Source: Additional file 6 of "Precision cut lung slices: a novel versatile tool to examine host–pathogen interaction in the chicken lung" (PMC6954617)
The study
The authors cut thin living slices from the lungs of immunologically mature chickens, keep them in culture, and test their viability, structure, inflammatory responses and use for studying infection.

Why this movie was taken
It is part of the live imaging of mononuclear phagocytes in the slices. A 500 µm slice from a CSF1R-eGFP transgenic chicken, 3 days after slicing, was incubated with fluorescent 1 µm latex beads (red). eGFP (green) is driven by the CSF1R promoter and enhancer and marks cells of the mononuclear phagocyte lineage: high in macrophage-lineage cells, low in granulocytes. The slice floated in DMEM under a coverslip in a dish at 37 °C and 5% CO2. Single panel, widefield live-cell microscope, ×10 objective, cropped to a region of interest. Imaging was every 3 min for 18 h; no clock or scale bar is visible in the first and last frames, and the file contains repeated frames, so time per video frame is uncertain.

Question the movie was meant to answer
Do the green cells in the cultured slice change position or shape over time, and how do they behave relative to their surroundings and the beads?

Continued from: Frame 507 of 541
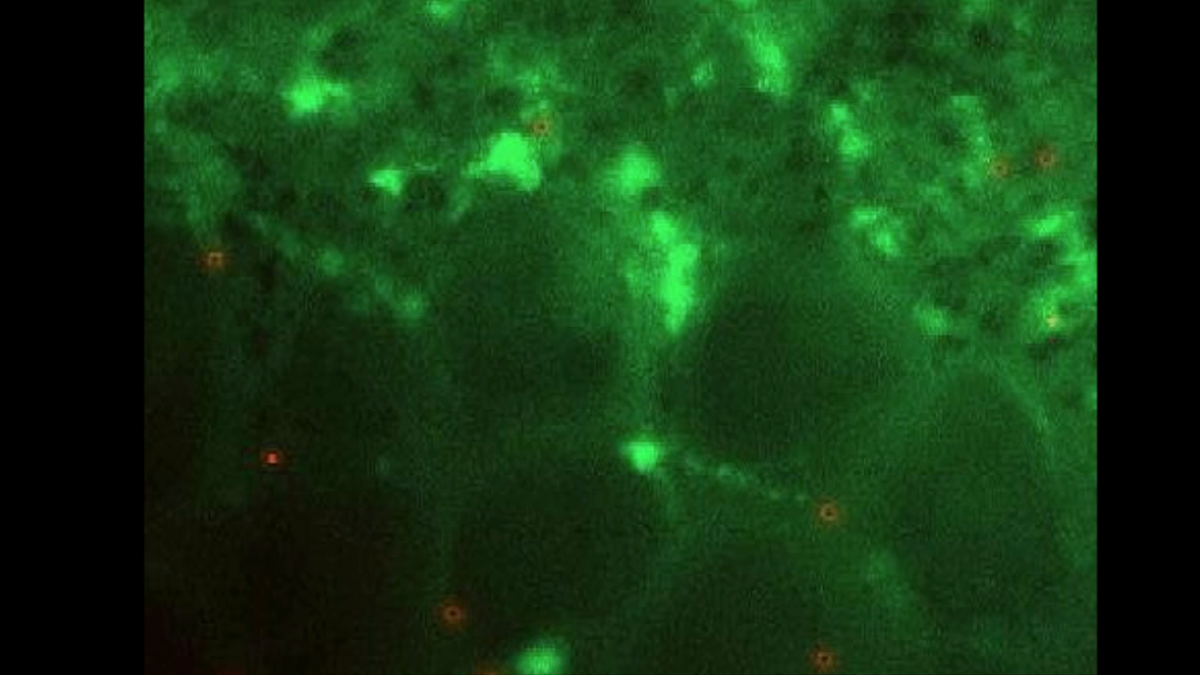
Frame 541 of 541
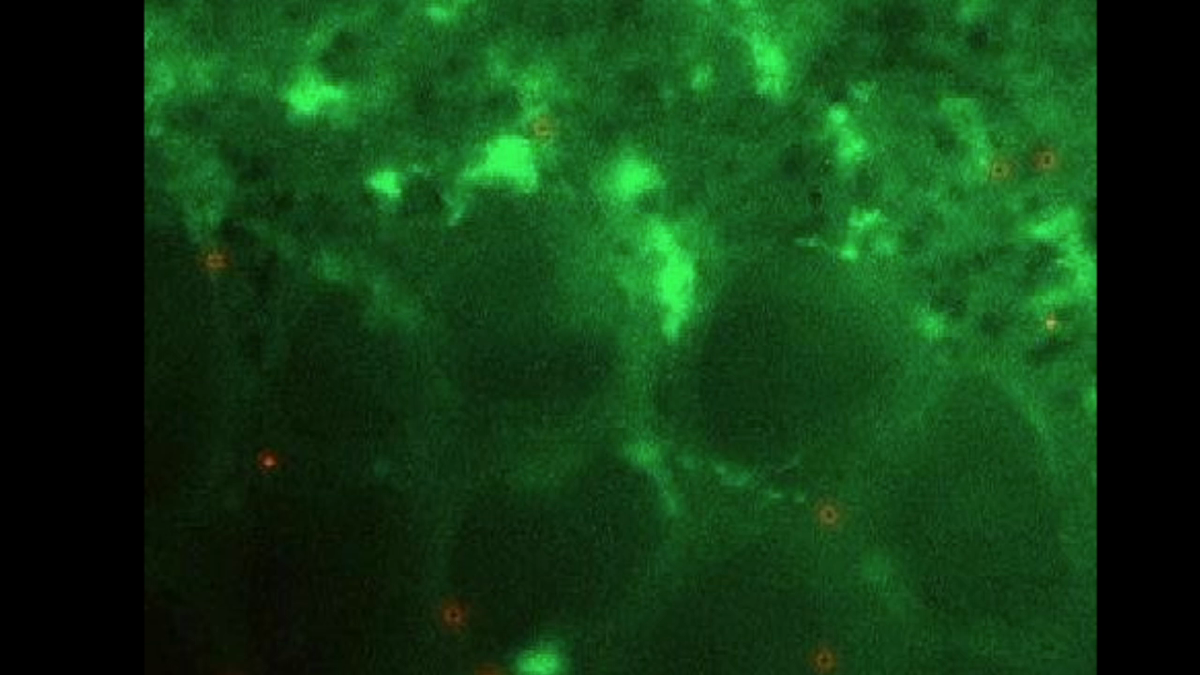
The travelling macrophage-lineage cell moves on from the septal junction, so it visited rather than settled. The compact bright body loosens early, then a fainter round body parts from the junction toward the open left margin, reaches about two and a half rounded-cell diameters away by just past mid-interval, comes back a little, lengthens along the wall of the next atrium and fades. The junction cell stays behind with its descending limb visible again, so two cells had overlapped and lasting contraction is unlikely. The hesitant path and repeated shape change fit crawling over a resident cell better than passive drift in fluid; its final fading suggests spreading or leaving focus.

At the far upper edge of the central atrium, a septal cell quickly sends an arm downward, then a thin process sideways for roughly a cell diameter; it thins by the end, consistent with actin-driven probing.

A bead again comes and goes near the far lower edge, loose in fluid or carried by a cell too dim to see. The movie ends with mostly anchored, reshaping cells, one clear traveller, and no demonstrated bead uptake.

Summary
Macrophage-lineage cells in this cultured slice mostly keep fixed posts along the thin walls, probably interatrial septa, while remodelling their processes; at least one leaves its post and crawls. The file holds only 217 distinct images, which makes about 11 h at the stated 3 min, or 5 min per image over 18 h, so events are placed by frame. The slice slides throughout and carries walls, cells and beads together, so movement is judged against neighbouring beads.

In frames 1–149, septal cells change outline, one patch near the left margin closes on another, and a bead cluster tumbles through and vanishes, in fluid or in a cell too dim to see. In frames 149–331, the left-margin cell forms a ring, contracts and loosens, a faint body reaches the bead pair (about 201–214), and both rounded cells lose their roundness. At about frame 350 the bead pair swings off the eGFP body beside it. From about frame 336 a cell at the dense cluster's edge repeatedly extends and withdraws a process. In frames 449–491 a cell leaves that cluster, crosses the atrium and reaches the junction below; after frame 511 it moves on. Actin-driven protrusion and myosin-driven contraction probably power these changes, but neither was imaged. Signal and haze vary together, so promoter activity cannot be read.

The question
The movie answers it for shape and position, less for beads. Shape change is well supported: the left-margin cell (141–261), the farther rounded cell (261–297) and the cluster's atrial process (336–449) all remodel, although focus changes complicate details. Most resident cells move only with their septa. The nearer rounded cell wanders out and back around the bead pair by up to about seven-tenths of its diameter (59–115, 284–331, 385–401). One cell truly travels, about ten diameters with a reversal, followed image by image until it overlaps the junction cell. No bead uptake is demonstrated: the pair stays outside the nearer rounded cell until it leaves view, and the septal arm beyond the junction never draws in its bead. Widefield overlap cannot exclude uptake elsewhere; in a companion movie of such slices a bead stays within a cell's outline for many images.

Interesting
1. The travelling cell left a dense cluster after repeated probing from the same edge. Probing may be how a cell tests the surface before leaving. Confidence is high that it travelled, and low to moderate that the prober and traveller are one cell. Sparse or photoconvertible labelling of cluster cells, with faster confocal stacks, would test this.

2. The farther rounded cell becomes long and faint and creeps most of a diameter along its septum (249–401), and is still there at the end. It may be settling and spreading on the wall, making rounding reversible. Confidence is moderate because defocus also dims it. Confocal stacks with membrane and viability dyes would test this.

3. The nearer rounded cell spends hours close to a bead pair, at times joined by an eGFP strand to a small body touching the beads (about 269–364), without visible uptake. Uncoated latex may be a weak stimulus, the cell may be poorly phagocytic, or a fainter cell may have handled the beads. Confidence is moderate for this cell only. Comparing opsonised, bacterial and plain particles, with cytochalasin controls and confocal sections, would distinguish these.

